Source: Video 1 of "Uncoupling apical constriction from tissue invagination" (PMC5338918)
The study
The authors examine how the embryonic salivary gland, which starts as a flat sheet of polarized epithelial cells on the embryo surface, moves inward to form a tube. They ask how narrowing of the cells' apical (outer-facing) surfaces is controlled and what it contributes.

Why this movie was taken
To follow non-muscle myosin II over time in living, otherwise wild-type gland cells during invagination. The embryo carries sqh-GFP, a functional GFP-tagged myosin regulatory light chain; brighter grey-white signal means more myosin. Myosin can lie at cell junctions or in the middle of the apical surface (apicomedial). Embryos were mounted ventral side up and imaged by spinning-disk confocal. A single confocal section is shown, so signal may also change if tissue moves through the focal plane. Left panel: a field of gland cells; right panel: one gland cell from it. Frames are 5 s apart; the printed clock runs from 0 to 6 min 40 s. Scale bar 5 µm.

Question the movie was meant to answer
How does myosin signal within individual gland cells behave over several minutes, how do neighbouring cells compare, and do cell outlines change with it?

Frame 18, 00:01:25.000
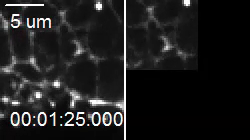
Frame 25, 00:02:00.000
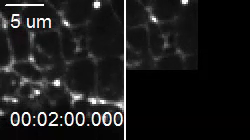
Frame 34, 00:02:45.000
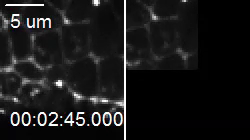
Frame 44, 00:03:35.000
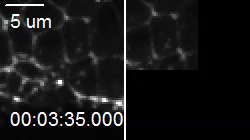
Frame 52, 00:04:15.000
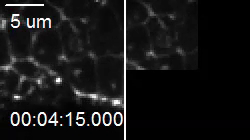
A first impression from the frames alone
Two pulses in one cell end differently: the first relaxes, while the second leaves a persistent focus and strand and the narrowing is held. Frames: the first medial assembly breaks into a branched remnant and haze, and the outline re-expands by about frames 34-42. The second gathers into a focus with a beaded strand that survives to frame 81, and the cell stays narrow. Other epithelia show both ratcheted and unratcheted pulses. Here the switch falls within one cell a few minutes apart, and a difference in medial architecture accompanies it. Inference: residual medial myosin, rather than peak strength, may set whether a step is kept. The movie ends about 45 s into the held phase, so relaxation may only be delayed.

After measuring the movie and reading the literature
One cell's first squeeze half-relaxes, second holds
In one fly salivary gland cell, a first burst of myosin fades and the cell regains about half the area it lost, while a second burst shrinks to a lasting spot and the cell stays small for the remaining 95 seconds; this looks like the already known difference between relaxing and "ratcheted" contraction pulses.

What cannot be tested comes first. Whether residual myosin holds a narrowed cell needs many pulses, an independent membrane marker, longer recording and ablation; none is available here. What follows concerns one cell, with one pulse of each kind.

In that cell the two contractions do end differently. I outlined it on averaged frames. In the first pulse apical area falls from 18.5 to about 12.5 µm², with the minimum close to the myosin peak. The medial mass then breaks up and area recovers to about 15.6 µm², roughly half of the loss (25-80% under vertex jitter). "Relaxes" should therefore read "half-relaxes", and mid-cell width barely recovers at all. The second assembly begins near frame 50, forms a ring, and condenses to a spot joined by a strand to the top-left corner. Area drops to about 11.7 µm² by frame 62 and is 11.1 at frame 80: no re-expansion over about 95 s.

Myosin differs in parallel. Raw peaks are 13,960 and 11,000; 120 s later 14% remains after the first and 41% after the second. Stricter thresholds give 1-2% against 27-40%, and a persistence index gives about zero against 0.44-0.79. Field dimming is similar in both intervals. The local rim is not: it dims after the first pulse and brightens slightly after the second, which shrinks the contrast to about 17% against 37% without reversing it.

Several measurements sit badly with residual myosin as the cause. Integrated medial myosin falls by nearly half again during the hold while area stays low; the width gained in the first pulse was kept after its myosin had gone; and one corner moves inward before the second medial peak. Tissue forces or a later relaxation beyond the last frame remain possible. Two neighbours were examined and neither gave a scorable pulse, and the other movies cannot serve.

The idea is already in print. Ventral furrow pulses were sorted into ratcheted, unratcheted and unconstricting classes; ratcheted ones left more myosin, unratcheted ones almost none, and single cells tended to move toward ratcheting. Pulsed constriction with relaxation and stabilization was shown in this gland in 2014. The source paper prints this cell in Figure 2F, both endings included, without comparing them in the passages read.

I call it a real, clear single-cell example of a known kind. What is left as new is small: the example in this tissue, and the contrast between an edge-attached mass that dissolves and a ring that condenses to a tethered focus.

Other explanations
(1) Relaxation only delayed beyond the movie's end, about 0.15. For: 95 s of hold; medial myosin still falling. Against: pulse 1 had regained 5-13% by 30 s after trough, pulse 2 none by 90 s.
(2) Tissue holds the cell (neighbours, tilt toward the pit, boundary cable) and the focus is a passenger, about 0.20. For: top-right corner moves in from frames 44-48; hold despite falling myosin; the lower-right neighbour also narrows late by eye and carries a spot. Against: the main loss, frames 52-62, goes with the second assembly; area is 20% into its loss at frame 55, just after medial half-rise at frame 53.
(3) Focal drift or tilt, about 0.05. For: single section; field falls to 0.46x; local rim behaves differently in the two intervals. Against: corners and edges stay visible as medial signal fades and later returns.
(4) Anchorage: first mass touches the right edge and lower-right corner, second is central with a strand to the top-left corner. Compatible with the above and not separable with two pulses; no separate probability.

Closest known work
Nearest: PMC4445457 (Nat Commun 2015), opened. Same: ratcheted and unratcheted pulses in wild type; more persistent myosin in ratcheted pulses, near zero in unratcheted; single cells biased from unratcheted to ratcheted; both classes enriched for higher amplitude than unconstricting pulses. Differs: ventral furrow, many pulses. Left as new: only that one salivary gland cell shows it, plus the ring-to-focus geometry.
PMC4064686 (Dev Cell 2014), opened. Same gland, sqh-GFP, stepwise constriction with "relaxation and stabilization"; no residual-myosin comparison in the passages read.
PMC7403717 (EMBO Rep 2020), opened. Ratcheted and non-ratcheted constriction in mesoderm; ratchet needs βH-spectrin.
PMC11361641 (J Cell Sci 2024), opened. βH-spectrin co-pulses with medial myosin in this gland; ratcheting discussed.
PMC10171865 (mouse gastrulation), seen in search only, not opened.

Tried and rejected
First crops and boxes were misplaced; the inset is x 127-197, and they were not used for measurement. Dividing by the whole-field mean made the second residual equal its peak; this over-corrects, so raw and rim-based values are reported. Full relaxation after pulse 1 and a 45 s hold are both rejected. Neighbour test tried: the lower-right cell assembles medial myosin at about frames 42-54 and keeps small spots while narrowing slightly late; the cell to the left has a faint focus at about frames 50-66 that fades with no clear size change. By eye these lean the same way, but outlines or pulses are too incomplete to score, so they count as 0 of 2 repeats. Video 2 was tried and is too coarse.

